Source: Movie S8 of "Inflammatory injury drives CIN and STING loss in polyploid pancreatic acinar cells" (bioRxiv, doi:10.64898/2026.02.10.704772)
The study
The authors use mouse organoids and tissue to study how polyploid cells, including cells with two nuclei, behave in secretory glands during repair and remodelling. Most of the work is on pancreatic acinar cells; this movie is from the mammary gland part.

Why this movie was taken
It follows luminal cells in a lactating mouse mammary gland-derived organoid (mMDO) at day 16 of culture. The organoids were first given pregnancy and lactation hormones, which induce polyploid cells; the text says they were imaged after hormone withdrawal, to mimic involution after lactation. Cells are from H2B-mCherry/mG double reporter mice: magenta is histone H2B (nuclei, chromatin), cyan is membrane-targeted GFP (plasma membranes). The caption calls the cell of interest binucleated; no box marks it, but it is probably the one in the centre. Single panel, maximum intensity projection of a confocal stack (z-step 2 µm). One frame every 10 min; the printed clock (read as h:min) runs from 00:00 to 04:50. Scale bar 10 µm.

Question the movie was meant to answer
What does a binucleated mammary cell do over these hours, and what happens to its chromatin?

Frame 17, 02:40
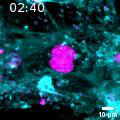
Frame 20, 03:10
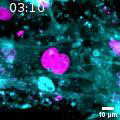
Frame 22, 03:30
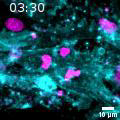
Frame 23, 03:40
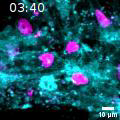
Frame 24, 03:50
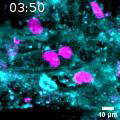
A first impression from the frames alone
Two nuclei pool into one three-armed plate and segregate three ways. Seen: two smooth lobes at 03:10, one Y-shaped condensed mass at 03:20, and three masses at 03:30 lying in the gaps between the former arms. Known: this is the geometry of a tripolar spindle, and a binucleated cell usually enters mitosis with more than two centrosomes. Inference: a non-tumour, hormone-conditioned mammary cell re-enters the cycle and divides multipolarly, offering a route to lower or mixed ploidy as an alternative to apoptotic clearance in involution. This is probably the event the movie was chosen for, so its novelty lies in the tissue and setting.

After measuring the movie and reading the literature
Two-nucleus mammary cell splits its chromosomes three ways
In the one mammary cell filmed, two joined nuclei condense into one Y-shaped plate that is pulled three ways, as the authors report; two of the three new nuclei then come back into contact, so whether three cells were made is unsettled.

What could not be tested comes first. This is one cell in one movie (1 of 1), with no spindle label, no z-stack and no DNA measurement. It cannot show ploidy reduction, how often mammary cells do this, or whether it is an alternative to death in involution.

The first reader's observation holds. For more than three hours the cell carries a two-lobed H2B mass of steady area. Between 03:10 and 03:20 both lobes condense into one three-armed plate. At 03:30 there are three separate masses, each within about 20 degrees of the centre of a gap between former arms. A tripolar spindle is the best explanation. The masses swell again into textured interphase nuclei, so this is not fragmentation in death.

It is also what the movie was made to show. The caption calls it a binucleated multipolar division, and the text says such cells "often divide via multipolar reductive mitosis", citing this movie. The same steps appear in pancreas, and liver offers the precedent. The finding is therefore in the source paper. For mammary gland, this movie is the only support cited for that sentence, and Fig S6 holds no count, so "often" and "reductive" are not documented there. In vivo, such cells are reported to be cleared by apoptosis within 48 hours of involution.

One later detail is not in the passages I read. After separating to 23 µm at 03:40, the upper and left nuclei return to 12 µm at 03:50 and 10 µm at 04:00. They stay in contact to the end while the third leaves. One cleavage may have failed, leaving a binucleated and a mononucleated cell.

Several measurements do not support that step. Membrane signal between the pair is low, but it is similarly low inside a single nucleus and between the original lobes, so the measure cannot tell a membrane from none. The supposed early furrow was no stronger than a random line, and clearly separate nuclei sometimes score almost as low. In Movie S2, two of three daughters also return to about 9 µm, though over 80 minutes rather than 20. With one event each, speed alone is weak evidence. I therefore put failed cleavage at about 50%, close to the rival of two sister cells pressed together. Furrow regression is described by the authors for an acinar cell, and tripolar division with failed cytokinesis is known in tumour cells.

The score is low because the event is real and already reported. The original z-stack at 03:40-04:50 would show whether a membrane divides the rejoined pair, and a count of cells, not chromatin masses, across more mammary divisions would test the word "reductive".

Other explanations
1. Three complete cells, with A and L pressed together as they flatten: about 45%. For: two of three S2 daughters also return, from 229-267 px at 10-20 min to 150 px (about 9 µm) 80 min after separation, and the membrane measure cannot exclude a membrane. Against: here the return takes 10-20 min, faster than in S2 (one event each). 
2. Two independent bipolar spindles, or a four-way division with one set hidden in z: about 4%. For: C and L look bent. Against: one connected plate, three arms, three masses; the paper reports no double plates in pancreas. 
3. A single lobed nucleus, or two overlapping cells, at the start: under 10%. For: the lobes always touch and no frame shows them apart; membrane signal cannot settle it. Against: both lobes condense into one plate, and no second plate appears. The caption's word "binucleated" is accepted, not proved. 
4. Apoptotic fragmentation: under 2%. The masses re-expand (284 to about 567 px by frame 26) and regain interphase texture.

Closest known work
Nearest: the source preprint (opened), which claims the same event in the same movie. What is left as new is only the unreported return of two daughter nuclei to contact, n = 1, cause unknown. 
PMC13325660 (passages opened): tripolar mitosis then cytokinesis failure giving polyploid progeny, by live imaging, in tumour cells; nearest to the failed-cleavage reading. 
PMC7843634 (passages opened): binucleated hepatocytes reduce ploidy by multipolar mitosis; same process, other organ. 
PMC4844753 (passages opened): binucleated alveolar cells are cleared by apoptosis within 48 h of involution in vivo; no multipolar division in the passages read. 
PMC11021458 (passages opened): polyploidization through early mitotic arrest; no multipolar exit in the passages read. 
Abstract openings only: PMC4891019, PMC3208627, PMC2719800 (multipolar mitosis, tetraploid cells, cytokinesis regression), PMC7098375 (mammary lactation and involution organoids).

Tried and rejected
Membrane signal as proof of furrow regression: rejected. The early "furrow" signal at frames 22-23 is at percentile 52-53 of random lines, the later low signal overlaps lines inside one nucleus, and pairs that are clearly apart (C with A or L) also fall as low as percentile 15-18 (frame 29). 
Absence of a return in S2 as a contrast: narrowed. Better outlines show two S2 daughters also come to about 9 µm, so only the speed differs. 
Integrated H2B as DNA content: rejected because of clipping, projection and compression. 
S5 for daughter number: chromatin unlabelled and nuclei leave focus, so not scored.

